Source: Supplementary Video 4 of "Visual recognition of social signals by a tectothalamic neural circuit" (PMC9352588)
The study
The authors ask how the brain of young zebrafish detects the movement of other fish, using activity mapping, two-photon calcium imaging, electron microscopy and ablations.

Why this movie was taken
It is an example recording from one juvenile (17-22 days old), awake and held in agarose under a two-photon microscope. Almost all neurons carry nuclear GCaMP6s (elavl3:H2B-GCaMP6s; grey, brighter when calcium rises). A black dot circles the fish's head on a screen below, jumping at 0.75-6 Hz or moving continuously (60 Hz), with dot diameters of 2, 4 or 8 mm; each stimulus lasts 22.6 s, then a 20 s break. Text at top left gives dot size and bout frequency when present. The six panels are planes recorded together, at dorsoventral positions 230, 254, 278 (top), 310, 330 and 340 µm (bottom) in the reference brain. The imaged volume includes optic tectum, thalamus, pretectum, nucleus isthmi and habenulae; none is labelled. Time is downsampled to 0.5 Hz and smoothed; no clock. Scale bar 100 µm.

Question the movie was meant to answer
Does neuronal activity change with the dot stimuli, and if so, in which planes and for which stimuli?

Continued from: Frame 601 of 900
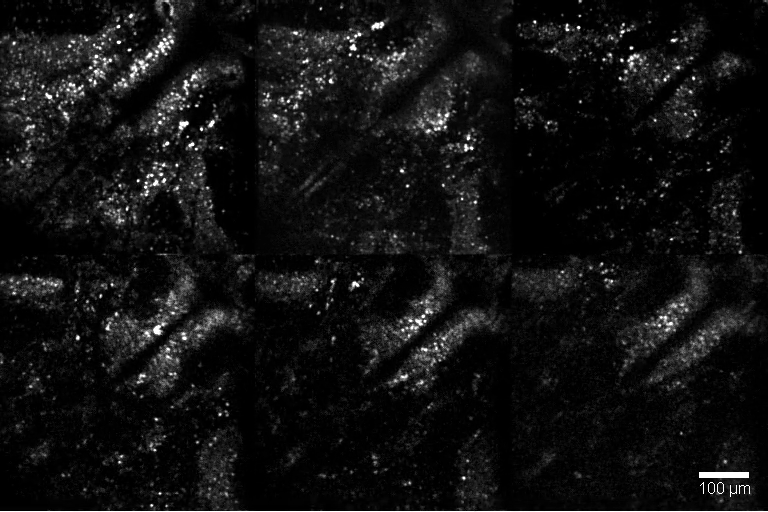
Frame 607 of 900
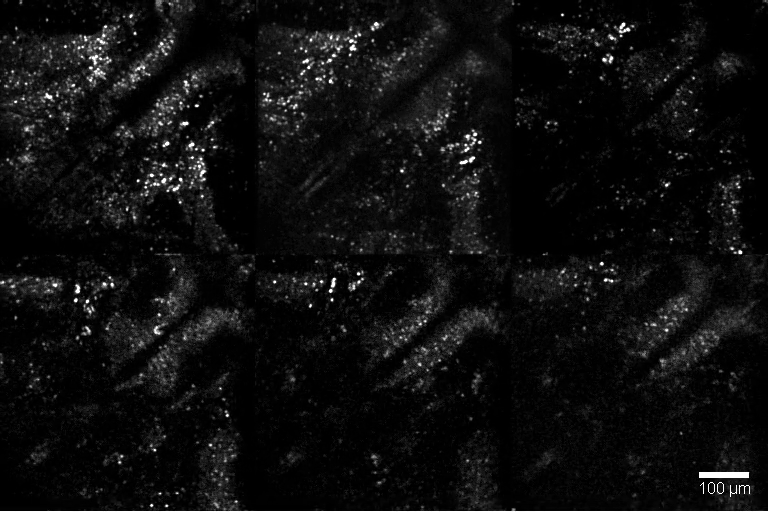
Neurons lining the midline quieten again over about 12 s, supporting the proposed start-up transient. H2B-GCaMP6s falls progressively from 230 to 340 µm, much as after frames 1 and 301 and in the same places, which fits a brief burst when scanning begins followed by nuclear calcium clearance. No dot is labelled, so this is not a response to one.

A second population strengthens as the first fades. Clusters near the inner ends of the outer, probably tectal, bands brighten over several frames and hold: beside the cell-poor pocket at 230 µm, on that side at 254 µm, and on the opposite side from 278 to 330 µm. Delayed firing after laser onset or arousal could drive them. However, some fine structures at 230 and 310 µm also change, so the tissue or focus may settle at each start and expose different nuclei.

The clusters of frame 307 therefore recur with recording onset and were not a one-off burst.

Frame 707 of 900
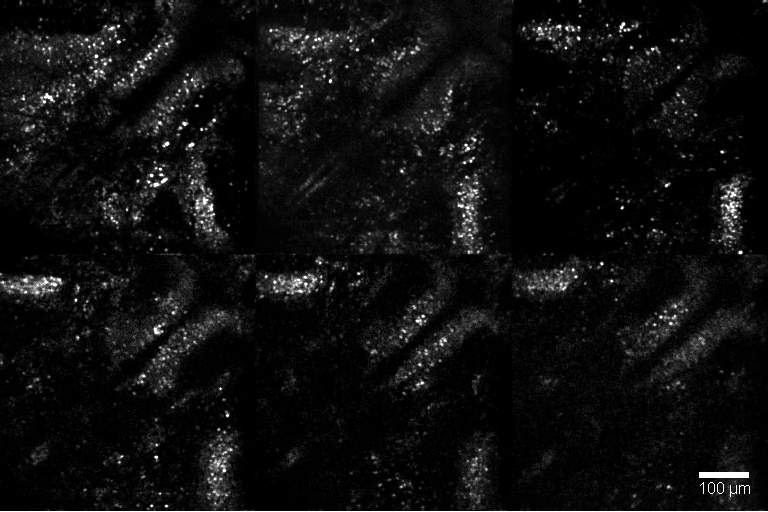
The outer, probably tectal, bands respond most strongly to the continuous 8 mm dot, while the paired midline groups, probably thalamic, prefer the same dot when it jumps. The start-up clusters fade over the first minute and visual responses dominate again. Two 8 mm, 1.5 Hz dots (frames 609-619 and 653-661) raise H2B-GCaMP6s in both midline groups at 254, 278 and 310 µm, to between two and three times rest at 278 µm. The 4 mm, 6 Hz dot (631-641) raises one band at 230-278 µm and mainly the group on its side, as at frame 274, so selectivity for slow jumping is graded.

Two continuous 8 mm dots then run back to back. The first (673-683) drives the bands in turn: one side at 675-677, the other at 679, the first again at 687. The second (695-705) drives one band to almost five times rest at 278 µm at 705, with the dot still on, and its partner peaks at 707, just after the label goes. The groups add nothing during the first and only a small one-sided rise during the second. The surge at 707 is therefore the late part of a visual response plus carry-over, and strong band activity does not strongly recruit the midline groups.

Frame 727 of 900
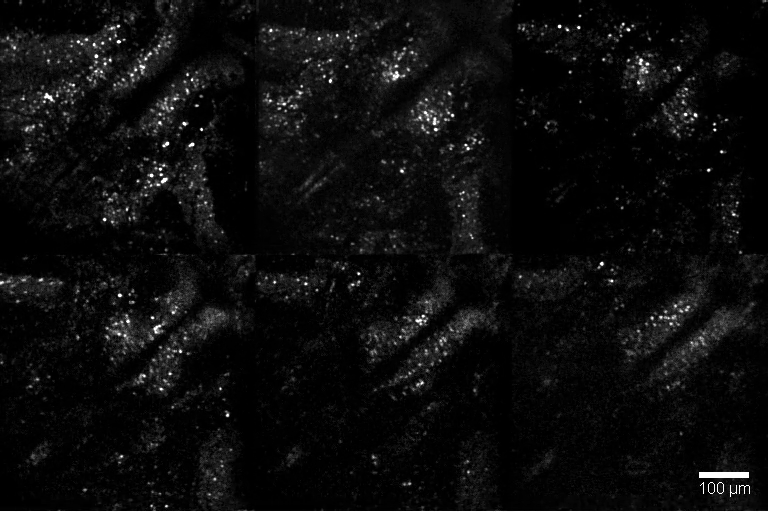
The paired midline groups, probably thalamic, switch on for the 4 mm, 1.5 Hz dot and stay active, while the outer, probably tectal, bands respond only briefly. The bands' surge first decays without a dot between frames 707 and 714, as expected of carry-over from the previous stimulus. At 717, with the label just on, groups and bands are both still low; by 719-721 H2B-GCaMP6s has risen on both sides at 254 and 278 µm and most strongly in one group at 310 µm, and the partner peaks at 723. One band rises in step with the first group at 719 and the other at 721, both well below their 707 level. The groups therefore start with the bands rather than after a long delay, but the bands fade by 725 while the groups hold.

The groups probably integrate successive jumps, or receive drive that outlasts any one tectal location's response. Slow nuclear calcium contributes, but the bands fall quickly with the same indicator. They are still active at 727, when the dot has just ended. The two sides overlap here, so strict side-by-side succession is too simple and they may share input. Cells lining the midline at 340 µm barely change, arguing against general arousal.

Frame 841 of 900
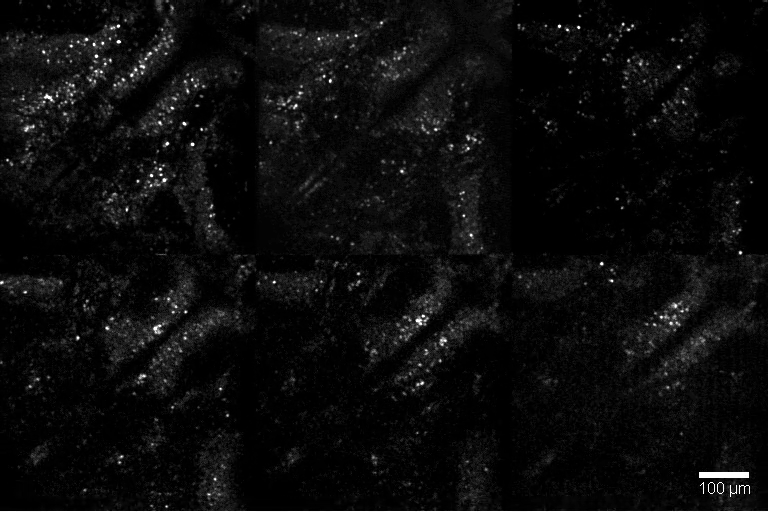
The paired midline groups, probably thalamic, respond weakly to 2 mm dots but strongly to a slow 4 mm dot, so they have not tired. With the continuous 2 mm dot (frames 737-747) only one group rises slightly, at 745-747. With the jumping 2 mm dot (759-769) that group rises further from rest, by about three quarters at 278 µm at 767, alongside the outer, probably tectal, band on its side. With the second continuous 2 mm dot (781-789), that band is strongly active while both groups stay near rest, again dissociating tectal drive from the midline response.

The 4 mm, 0.75 Hz dot (803-811) then raises H2B-GCaMP6s in both groups to between two and two and a half times rest at 278 µm, with one peaking at 809 and its partner still climbing to 813. They are low at 803 only because the dot has just begun. The bands are only moderately active during this dot, so the groups do not need strong band activity. The next 2 mm, 1.5 Hz dot (823-833) gives small rises only, in keeping with weaker drive from small dots.

Without a dot at 841, both populations are low, while midline cells at 230 µm remain bright, arguing against general signal loss.

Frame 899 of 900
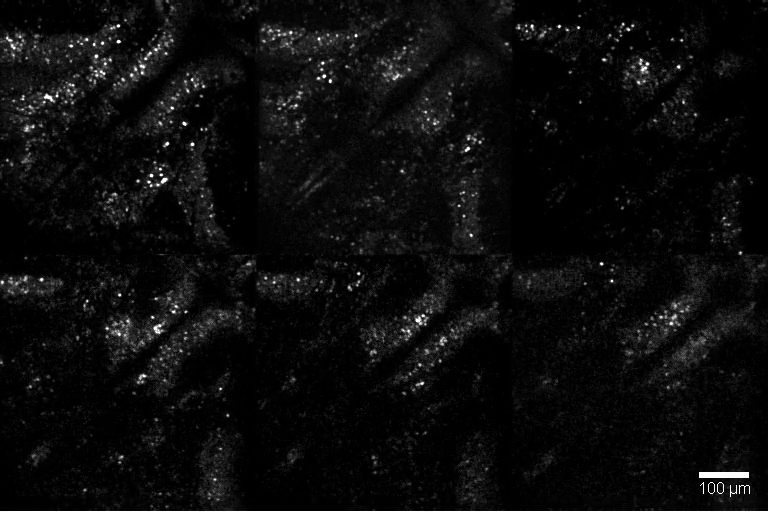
The paired midline groups, probably thalamic, respond once more to the 4 mm, 1.5 Hz dot (frames 845-853): H2B-GCaMP6s peaks in one group at 847 and in its partner by 851, at 254, 278 and 310 µm. At 859-860, without a dot, the partner is bright again while the first group has dimmed, through persistent firing or slow clearance. The 4 mm, 3 Hz dot brings only a modest rise near 867 although one outer, probably tectal, band responds strongly at 873, and both groups are low by 880.

Early in the 6 Hz dot (887-889), the outer bands brighten on both sides while the groups stay weak. By 897, with the dot still labelled, one group is bright at 254, 278 and 310 µm and the band on its side rises a second time; at 899 the group's signal is carried over. This late, one-sided response fits the dot returning to that group's side.

Overall, neuronal activity follows the dots. Bands respond to every stimulus and most to large smooth motion, whereas midline groups at 254-310 µm favour slow jumps and larger dots, by degree rather than absolutely. Since each presentation seems to cover about one full circle, comparing whole presentations rather than single moments largely averages out dot position.

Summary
Retinal input normally reaches tectum, pretectum and thalamus; here nuclear GCaMP6s reports the resulting firing with a lag of seconds. Over about 30 min (roughly 2 s per frame, 42 dot presentations), two populations separate. The outer bands, probably tectal periventricular neurons, respond to every kind of dot and most to large smooth ones. One side typically peaks near dot onset, the other a few seconds later, and the first often again near the end (245, 247, 255; 397, 401, 407), as expected if each presentation carries the dot about once around the fish.

The paired midline groups, probably thalamic, brighten mainly with slow jumps: 8 mm at 1.5 Hz (77, 205, 425, 615, 661), 4 mm at 0.75 Hz (61, 551, 809) and 4 mm at 1.5 Hz (145, 589, 721, 851). They stay active through most of a presentation. Responses to 2 mm dots are smaller.

Separately, neurons lining the midline are bright at frames 1, 301 and 601 (about 0, 10 and 20 min), then fade over about 12 s in the same places each time, probably a transient at the start of each recording block.

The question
Largely answered for this fish. Activity clearly changes with the dots. The bands respond from 230 to 340 µm: on average they rise by about 180-190% of resting displayed brightness with the continuous 8 mm dot, 110-140% with the continuous 4 mm dot, and 70-125% with 1.5 Hz dots. The midline groups respond at 254, 278 and 310 µm with nearly the reverse order: about 140-160% for 8 mm at 1.5 Hz, 90-130% for 4 mm at 0.75 or 1.5 Hz, 40-75% for 4 mm at 3 or 6 Hz, about 65% for 2 mm at 1.5 Hz, and 10-40% for continuous dots of any size. At 1.5 Hz their response grows with dot size; with smooth motion size makes no clear difference. Selectivity is graded: 3 and 6 Hz sometimes recruit one group strongly (181, 274, 535). Cells beside the midline at 340 µm change far less. Limits: one fish, four to six repeats per stimulus, slow calcium, no anatomical labels, and text that drifts by several seconds against the responses within each block, so exact latencies are unsafe. A thalamic site agrees with work in adult *Danionella*, where dorsal thalamus and tectum also contain neurons responding to fish-like motion (PMC13736696).

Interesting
1. During slow-jump dots the first midline group starts within about 2 s of the band on its side, but then holds its signal while the band falls (417-429, 719-729). Slow calcium alone cannot explain this, since the bands use the same indicator. They may have wide visual fields, integrate successive jumps, or keep firing between them. Fairly sure of the difference, unsure of the cause. Test with faster indicators, fixed dot positions and varied jump numbers, and by silencing tectum.

2. One midline group usually leads and its partner peaks several seconds later (77-81, 419-427, 589-595), with overlap; faster dots often drive one side only (274, 535). Each may favour one side of visual space while sharing input. Moderately sure. Test by mapping receptive fields, stimulating one eye at a time and tracing connections between sides.

3. Midline cells are bright at each probable block start, and clusters at the inner ends of the bands strengthen as they fade (301-307, 601-607). This could be laser-evoked light sensing or arousal. Sure that it recurs, unsure why; focus settling may add to it but does not explain the midline burst. Test with scan onset alone, eyes removed, altered laser wavelength or power, and tail tracking.

